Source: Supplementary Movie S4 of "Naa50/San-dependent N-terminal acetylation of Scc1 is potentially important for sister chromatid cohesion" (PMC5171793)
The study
The authors use genetics, biochemistry and live imaging in Drosophila flies and cultured cells to ask what San, an enzyme that acetylates the N-termini of proteins, does in dividing cells.

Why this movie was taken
It repeats the San depletion experiment with a second double-stranded RNA that does not overlap the first, as a check on RNAi specificity. It shows Drosophila S2 cells, 96 h after san RNAi treatment, stably expressing GFP-Histone H2B (chromosomes) and mCherry-α-tubulin (microtubules). Three panels, left to right: tubulin alone (grey), histone alone (grey), and the merge (histone green, tubulin red). A white arrowhead in the middle panel, added by the authors, follows one histone-labelled object over time. Each frame is a maximum projection of 5 planes 0.8 µm apart, one frame every 30 s; the printed clock (h:min:s) runs from 00:00:00 to 00:44:30. 100x objective; no scale bar visible in the frames supplied.

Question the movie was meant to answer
How do the chromosomes and microtubules of a dividing cell behave over time when San is depleted with this second dsRNA?

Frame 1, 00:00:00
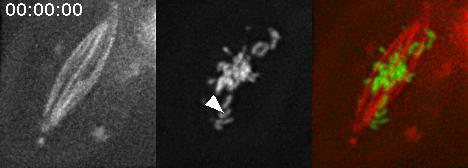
A Drosophila S2 cell is in mitosis. Its α-tubulin-labelled microtubules have built a long, bipolar spindle with thick bundles converging toward two poles, and its H2B-labelled chromosomes are condensed.

Normally, cohesin rings hold sister chromatids together while their kinetochores attach to opposite poles. Cohesion resists the pull, so tension builds, the pairs gather at the equator, and attachments stabilise. The spindle checkpoint delays anaphase until kinetochores are attached; separase then cleaves cohesin's Scc1 subunit and the sisters part together. Earlier work in flies and human cells links San/Naa50 to sister cohesion, so depletion tests whether chromosomes can still hold a biorientated position. A second, non-overlapping dsRNA makes an off-target explanation less likely.

This cell has not formed a compact metaphase plate. Many chromosomes sit in a ragged cluster at mid-spindle, while others are strung toward both poles, including a ring-like body on one side and the arrowed piece on the other. This scatter without two coherent anaphase groups fits failed alignment, possibly with sisters already separated. Ordinary prometaphase congression could look similar, and one projected frame cannot distinguish single chromatids from paired ones. If cohesion is lost, the stray pieces should keep moving between poles rather than settle at the equator.

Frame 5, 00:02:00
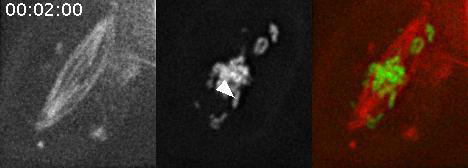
The spindle is still moving individual chromosomes, and the arrowed one now travels away from its pole toward the equator. It lingers in the polar group for about the first minute, then leaves and by 00:02:00 lies as a rod against the edge of the central cluster. The rod ahead of it has already joined that mass. Other pieces stay near that pole, and the ring-like body and its neighbour remain on the opposite side.

Inward motion probably means a kinetochore has engaged microtubules leading toward the equator or opposite pole, by motor-driven sliding or end-on capture, perhaps helped by chromokinesin push on the arms. A small piece on the cluster's flank seems to dip poleward and return.

The spindle stays bipolar and does not clearly lengthen, and no coordinated poleward separation appears, so this is not normal anaphase. One inward trip equally suits late congression of an intact pair or a lone chromatid switching poles; a return poleward would favour unstable attachment.

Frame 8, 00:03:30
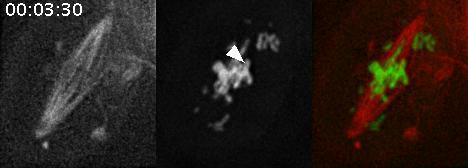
The arrowed chromosome does not settle at the equator: it keeps going and crosses to the other half of the spindle. It enters the central mass around 00:02:30, is lost among its neighbours at 00:03:00, where only the authors' arrowhead preserves its identity, and reaches the far edge by 00:03:30. It covers roughly a quarter of the spindle length in 90 s.

An attached, cohesive pair is normally checked near the equator by its sister's opposing pull. Continued passage therefore favours a lone chromatid whose kinetochore has been captured from the opposite pole, with nothing holding it back. Overshoot by an intact pair remains possible.

A second, thin rod stretches out of the cluster and stands free on that same far side, so chromosomes are leaving the mass as well as joining it. The outermost body there slips back from its pole to lie beside the ring-like one. With movement in both directions along a still-bipolar spindle, this is not coordinated anaphase.

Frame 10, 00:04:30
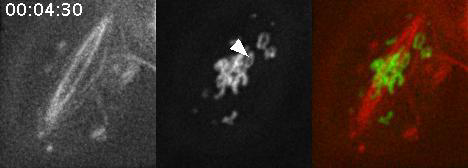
The arrowed chromosome slows sharply just past the central mass. It drifts about 5% of the spindle length poleward in this minute, against roughly a quarter in the previous 90 s, and ends as a thin, curved body on the cluster's edge. The slowing tempers my claim that nothing holds it back: a cohesive sister could be braking it. A lone chromatid could also stall, if its kinetochore loses its grip or contacts microtubules from both poles, or if chromokinesins push its arms outward.

Other chromosomes still move independently. The free rod beside it is no longer separate by 00:04:30, and the small piece on the opposite flank also disappears against the mass; both have probably rejoined it, though overlap in projection could hide them. One of the two ring-like bodies shifts toward the equator while its neighbour stays, so the two are not moving as a unit.

The spindle keeps its length and two poles, with no coordinated separation, so there is still no normal anaphase.

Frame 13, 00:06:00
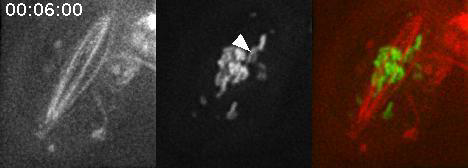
The arrowed chromosome stays almost parked on the far side of the equator. It creeps only a few percent of the spindle length poleward in 90 s, separates from the cluster by 00:05:00, and narrows into a thin rod along the microtubules. That shape suits a chromosome held by its kinetochore with arms trailing along the fibre, but rotation could produce it too. A stall this long weakens the idea of a free run to the pole, without proving a cohesive sister.

Its former ring-like neighbour also becomes a rod by 00:05:30, lying end to end with it, perhaps after microtubule capture or simply turned edge-on. The second ring-like body moves toward the equator, fastest after 00:05:30, and dims, probably partly leaving the imaged planes. At the opposite pole, the stray piece straightens and shifts slightly inward.

The spindle keeps its length while its bundles bow apart and resolve more clearly. Chromosomes therefore still move individually, with neither a metaphase plate nor anaphase.

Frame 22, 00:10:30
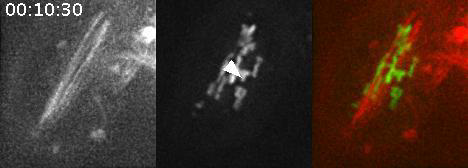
The cell is losing its central cluster. After about 00:07:30 the chromosomes pull out along the spindle as separate thin rods, and by 00:10:00 several lie near one pole. Sister cohesion is probably failing progressively, perhaps through premature cleavage or fatigue under spindle pull.

The arrowed chromosome stays parked until about 00:09:00, then reverses, moving back to mid-spindle by 00:10:30 at about its first-crossing speed, a quarter of the spindle length in 90 s. Its rod-shaped neighbour also moves inward, while the remaining ring-like body appears to cross the equator by 00:07:30 and joins the stray piece beyond it. Such reversals suit lone chromatids whose kinetochores detach and are recaptured from the other pole, though the histone signal still cannot count sisters.

A disorderly anaphase is the main alternative, but inward and outward movements coexist. The bundles draw together into a narrower, still bipolar spindle without clear elongation, so failed cohesion during continuing mitosis fits better.

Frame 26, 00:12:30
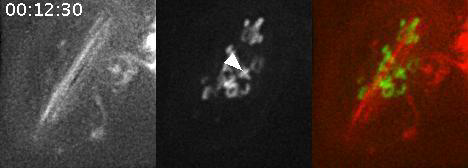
The cell's chromosomes are splitting into two unequal sets without a coordinated anaphase. By 00:11:30 a gap opens between the group nearest one pole and the rest; the trailing members of that group keep drawing poleward, by under a tenth of the spindle length. There is no matching retreat to the other pole: the ring-and-rod material in that half moves inward until about 00:12:00, and several pieces regroup near mid-spindle. This tempers my reading that the central cluster was simply being lost.

The arrowed chromosome ends its fast reversal and hovers near mid-spindle, changing from a rod to a compact, crossed body. Opposing microtubule contacts, weak attachment or arm ejection could hold it there, so the pause alone does not show cohesion.

From 00:12:00, former rods give way to rings and hooks, probably as poleward pull slackens or chromosomes rotate. The spindle remains bipolar without clear elongation, which favours continued mitosis with unstable attachments over normal anaphase.

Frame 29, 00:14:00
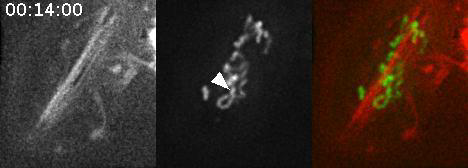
The arrowed chromosome resumes travelling and crosses the equator again, apparently back into the half where it began. It covers about a sixth of the spindle length in 90 s, fastest between 00:13:00 and 00:13:30, and ends against a ring-shaped neighbour that also shifts toward the less crowded pole. A second crossing strengthens the case for repeated capture and release, probably of a lone chromatid without a sister to oppose each pull, though an unstably attached pair remains possible.

Other chromosomes move the opposite way at the same time: a faint one on the spindle's flank travels poleward and joins the crowded polar group. By 00:13:30 a string of rods bridges the gap, so the two sets I described at 00:12:30 were a passing arrangement, not lasting segregation.

The outermost rod near the less crowded pole hardly moves along the spindle. With the spindle bipolar and no clear elongation, the cell still appears to be in mitosis with chromosomes moving individually, not in anaphase.

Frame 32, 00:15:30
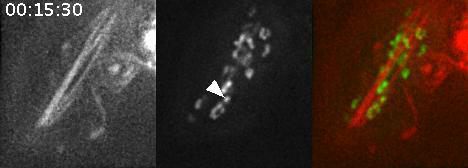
The chromosomes in the less crowded half now drift poleward side by side, while others move against them. The arrowed chromosome advances about 6% of the spindle length, nearly all of it after 00:15:00; its ring-shaped neighbour and the outermost rod, which had been nearly still, each advance about 8–10%. This suits several kinetochores being drawn toward the same pole by shortening or poleward-sliding microtubules.

That half alone could pass for the start of anaphase, but the opposite half does not match it: a bright rod slips inward from the crowded pole by roughly a tenth of the spindle length. A body that appears to be the arrowed chromosome's flank neighbour leaps toward mid-spindle after 00:15:00, covering about 13% in 30 s. Such a leap probably reflects fresh capture from the other pole.

The bridging string breaks into discrete rods, rings and compact bodies. The spindle remains bipolar without clear elongation, so independent movement during prolonged mitosis, probably with failed cohesion, still fits best.

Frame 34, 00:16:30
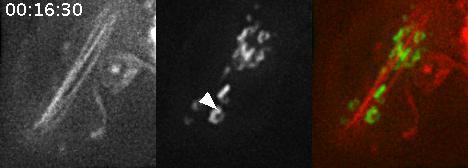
The arrowed chromosome keeps moving poleward, covering about 10% of the spindle length at a nearly steady pace. It meets its ring-shaped neighbour, which barely moves until 00:16:00 and rounds up by 00:16:30. A bright rod follows at roughly half that speed, while the outermost rod barely advances and dims. These different rates suggest that each kinetochore fibre shortens separately or that each grip differs.

The body that had leapt toward mid-spindle turns back, travelling about 8% of the spindle length and merging with the crowded group by 00:16:30. My proposed capture from the other pole was therefore brief, or the leap reflected arm ejection or sliding. A ring on the inner edge also disappears into that group, opening a wide gap with one faint rod left inside.

The gap resembles anaphase, but the sets are unequal and the crowded one gathers without moving poleward as a unit. With no clear spindle elongation, and an earlier gap having refilled, unstable attachment, probably of separated sisters, remains likelier.

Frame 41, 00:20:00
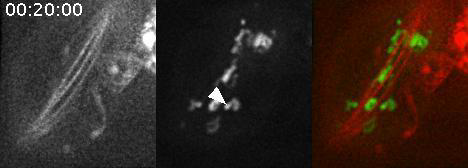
The crowded chromosome group breaks up and refills the gap at mid-spindle, further evidence that it was not an anaphase set. From 00:17:30 to 00:18:00 it is still one mass; by 00:19:00 a bright rod and hook lie near mid-spindle, and the rest divides into a string of rods along one flank and a tight clump on the other. That clump shifts toward the nearby pole and off the main bundles, perhaps because its kinetochores have lost firm attachment.

The arrowed chromosome rests against its ring-shaped neighbour until about 00:18:30, then slides sideways and equatorward as a compact body. The ring-shaped one dims and drifts poleward, so they no longer travel together. By 00:20:00 the arrowed chromosome forms a row across that half with two others, which probably met by chance.

The spindle is now lengthening: the pole of the less crowded half moves outward while the bundles bow and splay, and the projected length is roughly 10–15% greater than at the start. Lost sister links may no longer restrain motors that push poles apart; partial anaphase entry, or a spindle tilting flat, could do the same. Chromosomes still move independently.

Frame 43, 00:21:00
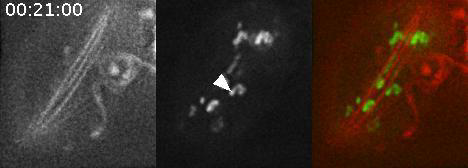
The arrowed chromosome heads back to mid-spindle, covering about 9% of the spindle length and opening from a compact, two-lobed body into a hook. Its row-mates do not follow: the bright one beside it stays put, so the row was indeed a chance alignment. The mid-spindle rod resolves into a faint part that stays behind and a bright, compact part that goes the other way, sliding about 8–9% toward the less crowded pole, mostly after 00:20:30. Such opposed traffic suits kinetochores gripping microtubules from different poles, though arm ejection could also drive the arrowed body.

The row's outer body splits into two pieces, the larger edging poleward and the smaller equatorward, each by 3–4%. This may be sisters parting or two overlapping chromosomes drifting apart; their unequal sizes make sisters less certain.

Near the crowded pole, the string of rods shortens and the flank clump resolves into bent rods. The spindle stays bipolar and keeps its added length. Coordinated anaphase should draw two sets apart, and these chromosomes still pass one another.

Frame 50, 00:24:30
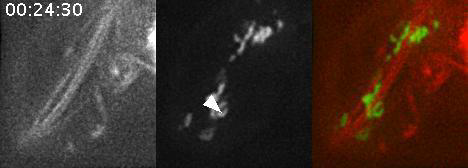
The arrowed chromosome reverses again, so its last inward trip was not congression: it pauses near mid-spindle until about 00:22:00, then returns toward the less crowded pole, covering roughly 15% of the spindle length by 00:24:30. Its bright former row-mate holds position, and the arrowed hook ends overlapping it. Renewed poleward capture of a weakly attached kinetochore probably drives the return; repeated switching still favours a lone chromatid, without proving it.

Other chromosomes also travel poleward in that half. The dim ring-shaped one advances about 8%, mostly between 00:22:00 and 00:23:00, and the larger outer piece about 6%. Its smaller partner is no longer distinct by 00:23:00, so whether they were parting sisters stays unresolved.

Across the spindle, the crowded group links into a zigzag, probably gathering a mid-spindle rod, while fainter pieces slide the other way and join the arrowed cluster. Two sets result, on a spindle that has kept lengthening to nearly a fifth beyond its starting length, so this comes closer to anaphase than the earlier gaps. Unequal rates, the stationary body and a straggling bridge still argue against a coordinated one.

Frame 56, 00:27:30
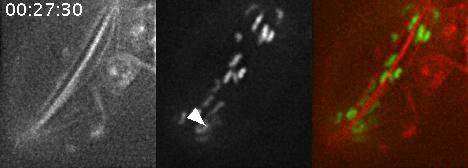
The chromosomes abandon another apparent segregation and stream back to mid-spindle from both sides. At 00:25:30–00:26:00 a wide gap, crossed only by one faint piece, could pass for anaphase. After 00:26:00, however, two rods leave the crowded group, the fastest phase being 00:26:30–00:27:30, about 15% of the spindle length. Bright bodies from the arrowed side advance similarly over two minutes, and by 00:27:30 they meet the two rods in a small mid-spindle cluster.

The arrowed chromosome goes the other way, drifting poleward about 12%, mostly by 00:26:30, then stops beside the dim ring-shaped one. Opposed traffic from one group again suggests each kinetochore is captured separately, probably on separated sisters.

Rods lie largely along the bundles, as expected for chromosomes towed by one end, but their shape cannot count chromatids. The bundles gather into one bright, dominant bundle from about 00:26:30, thin fibres fan from the arrowed half's pole, and the far end reaches the edge of the field: the spindle is now at least a fifth longer than at the start. Its poles have moved apart while chromosomes return inward, so elongation is uncoupled from segregation, unlike a committed anaphase.

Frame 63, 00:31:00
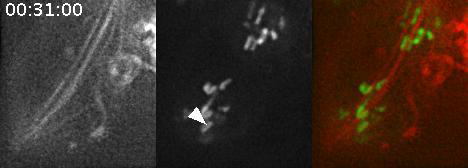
The chromosomes that had met at mid-spindle part again within about a minute, so that cluster was not the start of a plate. From 00:28:00 a bright rod heads toward the less crowded pole, covering about 13% of the spindle length in a minute. The rest folds into an arch with its apex toward the crowded pole, then travels that way as two parallel rods after 00:29:00, by about 13%, reaching the crowded group by 00:31:00. An apex-first shape suits a metacentric chromosome towed by its centromere, but two chromatids or an uncut pair pulled to one pole could look the same.

A smaller rod, probably shed from the arch, drifts toward the less crowded pole and stalls. A U-shaped body there moves inward about 10% after 00:30:00. The arrowed chromosome stays parked nearby, perhaps held by its kinetochore fibre.

The wide gap again resembles anaphase, and the long spindle, one end now at the edge of the field, adds to the resemblance. The inward traffic, the unequal sets and chromosomes that remain separate, condensed rods still favour unstable attachment during prolonged mitosis.

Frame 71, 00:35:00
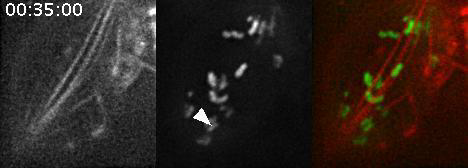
The chromosomes refill the gap again, so the separation at 00:31:00 was another passing arrangement. A hooked piece beside the less crowded set straightens along the bundles and appears to cross mid-spindle by 00:33:30, covering about a quarter of the spindle length, nearly half of that in the last 30 s. Its acceleration suggests a kinetochore fully engaging microtubules from the opposite pole. It meets a bright rod coming out of the crowded group; by 00:34:30 only one bright rod remains, then moves about 8% toward the less crowded pole by 00:35:00. The two may overlap, or one may have retreated.

Other attachments look weak: one chromosome leaves the crowded group and dims off the spindle's flank, while another swings across the bundles, as if no longer towed lengthwise. A ring near the arrowed chromosome opens into a U. The arrowed chromosome itself stays nearly parked. The spindle remains bipolar and long, and its bundles separate again. Chromosomes crossing an already lengthened spindle favour prolonged mitosis, probably with lone chromatids, over anaphase.

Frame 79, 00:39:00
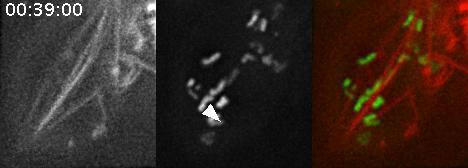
The chromosomes gather and disperse once more, with traffic running mainly toward the less crowded pole. The bright mid-spindle rod joins the bodies ahead of it by 00:35:30. From this tangle a hooked body extends back toward mid-spindle by 00:37:00, then straightens. By 00:39:00 bright rods lie end to end along one bundle, one of them probably this body, pulled poleward by a little over 10% of the spindle length in 30 s, with a fainter rod trailing.

The chromosome lying crosswise beside the crowded group stalls until 00:37:30, then turns parallel to the spindle and travels about 16% toward the equator in 90 s. A faint bundle becomes visible along its flank, so its kinetochore may have gained those microtubules. A dimmer rod also leaves that group.

Two bright rods stay near the crowded pole and the arrowed chromosome remains nearly parked, so this is not whole-cell drift. Anaphase sets would part; here both halves send chromosomes the same way, along a spindle that narrows and shows no further lengthening within the field. Independent capture, probably of separated sisters, still fits best.

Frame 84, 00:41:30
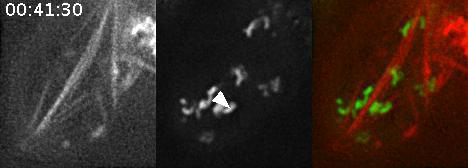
The spindle keeps loading most chromosomes into the arrowed half, while the arrowed chromosome itself starts moving again, the opposite way. The flank rod that had turned parallel to the spindle speeds toward that pole, covering about 16% of the spindle length by 00:39:30, which supports recent kinetochore capture. It meets the small flank pieces, and a V, then a U, leads poleward apex-first until about 00:41:00. This could be one chromosome towed by its centromere, or two joined or overlapping ones.

After 00:40:00 the arrowed chromosome ends its long rest, moving about 9% toward the equator and ending crosswise to the bundles, perhaps through lost grip and arm ejection or pull from the other pole. A hook approaches from the far half by about 13%. The end-to-end rods bunch and bend, suggesting slackened pull.

Two rods near the opposite pole stay put and come to form an arch. Lopsided groups and opposed traffic on a spindle that has already lengthened make prolonged mitosis with unstable attachments, probably of separated sisters, a better fit than anaphase.

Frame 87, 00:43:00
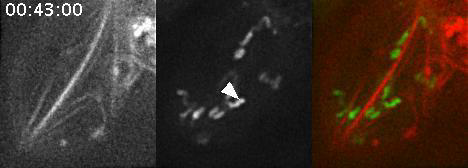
The spindle sends one chromosome back out of the arrowed half, so the loading I described at 00:41:30 was not one-way. A bright rod, still tethered end to end with its neighbours, breaks free by 00:42:00, then accelerates along the main bundle. It covers about a quarter of the spindle length in a minute, mostly in the last 30 s, much like the arrowed chromosome's first crossing. This suits a kinetochore newly captured from the far pole, with no effective sister opposing it.

The mid-spindle hook passes it going the other way, by about 14%, dimming and apparently reaching the arrowed chromosome, which edges roughly 7% equatorward. Near the far pole, the arch opens as one rod slips inward about 5%.

Beside the arrowed chromosome, a compact body resolves into two parallel short rods: possibly paired sisters, one folded chromosome's arms, or chance neighbours. The main bundle tightens and bows on the lengthened spindle. Opposed traffic along it still favours prolonged mitosis over anaphase.

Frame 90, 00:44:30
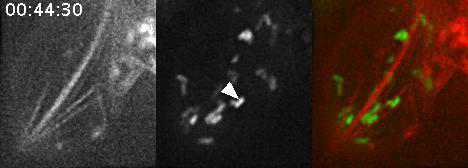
The cell ends the recording with its chromosomes still changing partners, in neither a plate nor a completed anaphase. The bright rod that sped toward the far pole gains about 8% of the spindle length by 00:43:30, then nearly halts as it merges with the rod ahead into one compact ball. Its kinetochore has probably lost poleward pull, or the two chromosomes have jammed. A smaller piece appears behind the ball from 00:44:00 and drifts slightly equatorward.

In the other half, the hook passes the arrowed chromosome and detaches by 00:44:30, about 6% closer to that pole, reaching the parallel rods, which also shift poleward and close together. Their pairing remains unresolved. The arrowed chromosome stays put while thin microtubule bundles straighten and end near it, plausibly the kinetochore fibre restraining it.

Over 44.5 min, repeated crossings by condensed chromosomes fit lost cohesion with checkpoint-prolonged mitosis, even though the spindle has lengthened by roughly a fifth or more. After cohesin cleavage in fly embryos, chromatids likewise lose attachment and move between poles during a mitotic arrest [PMC2258333]. Reproduction with a second dsRNA supports a San-specific effect, although H2B cannot count sisters.

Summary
Sister cohesion normally lets kinetochores pull against each other, holding chromosome pairs at the equator until anaphase. This San-depleted cell never shows a stable plate. At 00:00:00 a ragged central cluster sits between stray chromosomes on a bipolar spindle. The arrowed chromosome crosses the equator by 00:03:30, then parks. After about 00:07:30 the cluster scatters into separate rods. The arrowed chromosome reverses at 00:09:00–00:10:30, crosses again by 00:14:00, and later alternates between pauses and reversals. Wide gaps resembling anaphase open around 00:16:30, 00:25:30 and 00:31:00, but chromosomes refill each one. At 00:44:30 they remain scattered, condensed rods. The spindle holds its length for about 16 min, then slowly lengthens, by roughly 10–15% at 00:20:00 and at least a fifth by 00:27:30, when one end reaches the frame edge. Its several bundles become one dominant, bowed bundle with short fibres splayed from one pole. Repeated capture and release of separated sisters, probably with the checkpoint active, is my best explanation; fly embryos whose cohesin is cleaved show similar movements between poles, with cyclin B and BubR1 high [PMC2258333].

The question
The movie answers how they behave clearly, but why only partly. Chromosomes scatter and shuttle individually along a bipolar spindle, without a stable plate or completed anaphase. The best evidence is the arrowed chromosome's crossings (00:02:00–00:03:30, 00:12:30–00:14:00), the cluster's dispersal (compare 00:00:00 with 00:10:30), and the gap at 00:31:00, refilled by 00:35:00. The paper's control cell (Movie S1) instead holds a plate until about 00:17:00 of its own clock, separates two compact sets within 2–3 min, and rounds them into nuclei by about 00:26:30. The first dsRNA gives comparable scatter in Movie S2; Movie S3 keeps a compact plate with a few strays. The non-overlapping dsRNA therefore supports specificity, with variable severity. Microtubules stay organised between two poles while the spindle lengthens and reduces to fewer bundles. The authors call the arrowed body a single chromatid, but H2B cannot count sisters. Mitotic entry is not shown, and one cell cannot establish cause or frequency.

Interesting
1. The central cluster persists until about 00:07:30, then disperses. Cohesion might fail progressively under spindle pull, although sisters may already have separated. Confidence: low to moderate. Test: film from nuclear envelope breakdown with a centromere marker, such as CID, and measure when paired signals part, with and without microtubule depolymerisation.

2. The arrowed chromosome alternates fast runs with long rests, including about 00:27:30–00:40:00. Rests could reflect a persistent kinetochore fibre, attachment to both poles, or lost grip balanced by arm ejection. Confidence: high in the motion, low in the cause. Test: image kinetochores with microtubules at higher resolution, inhibit Aurora B, and compare with direct Scc1 cleavage.

3. The spindle lengthens over about 10 min and condenses into one bowed bundle, yet chromosomes keep shuttling and stay condensed. Too few sister links may remain to restrain pole-separating motors, as cohesion helps keep metaphase spindles short in budding yeast [PMC3190345]; partial anaphase-like change as Cdk1 activity falls, or a tilted spindle flattening into the imaged planes, could look similar. Confidence: moderate to high in the lengthening, low in the cause. Test: image the full cell depth with pole markers and follow cyclin B, Mad2 or BubR1, and the midzone protein Feo, with and without direct Scc1 cleavage.

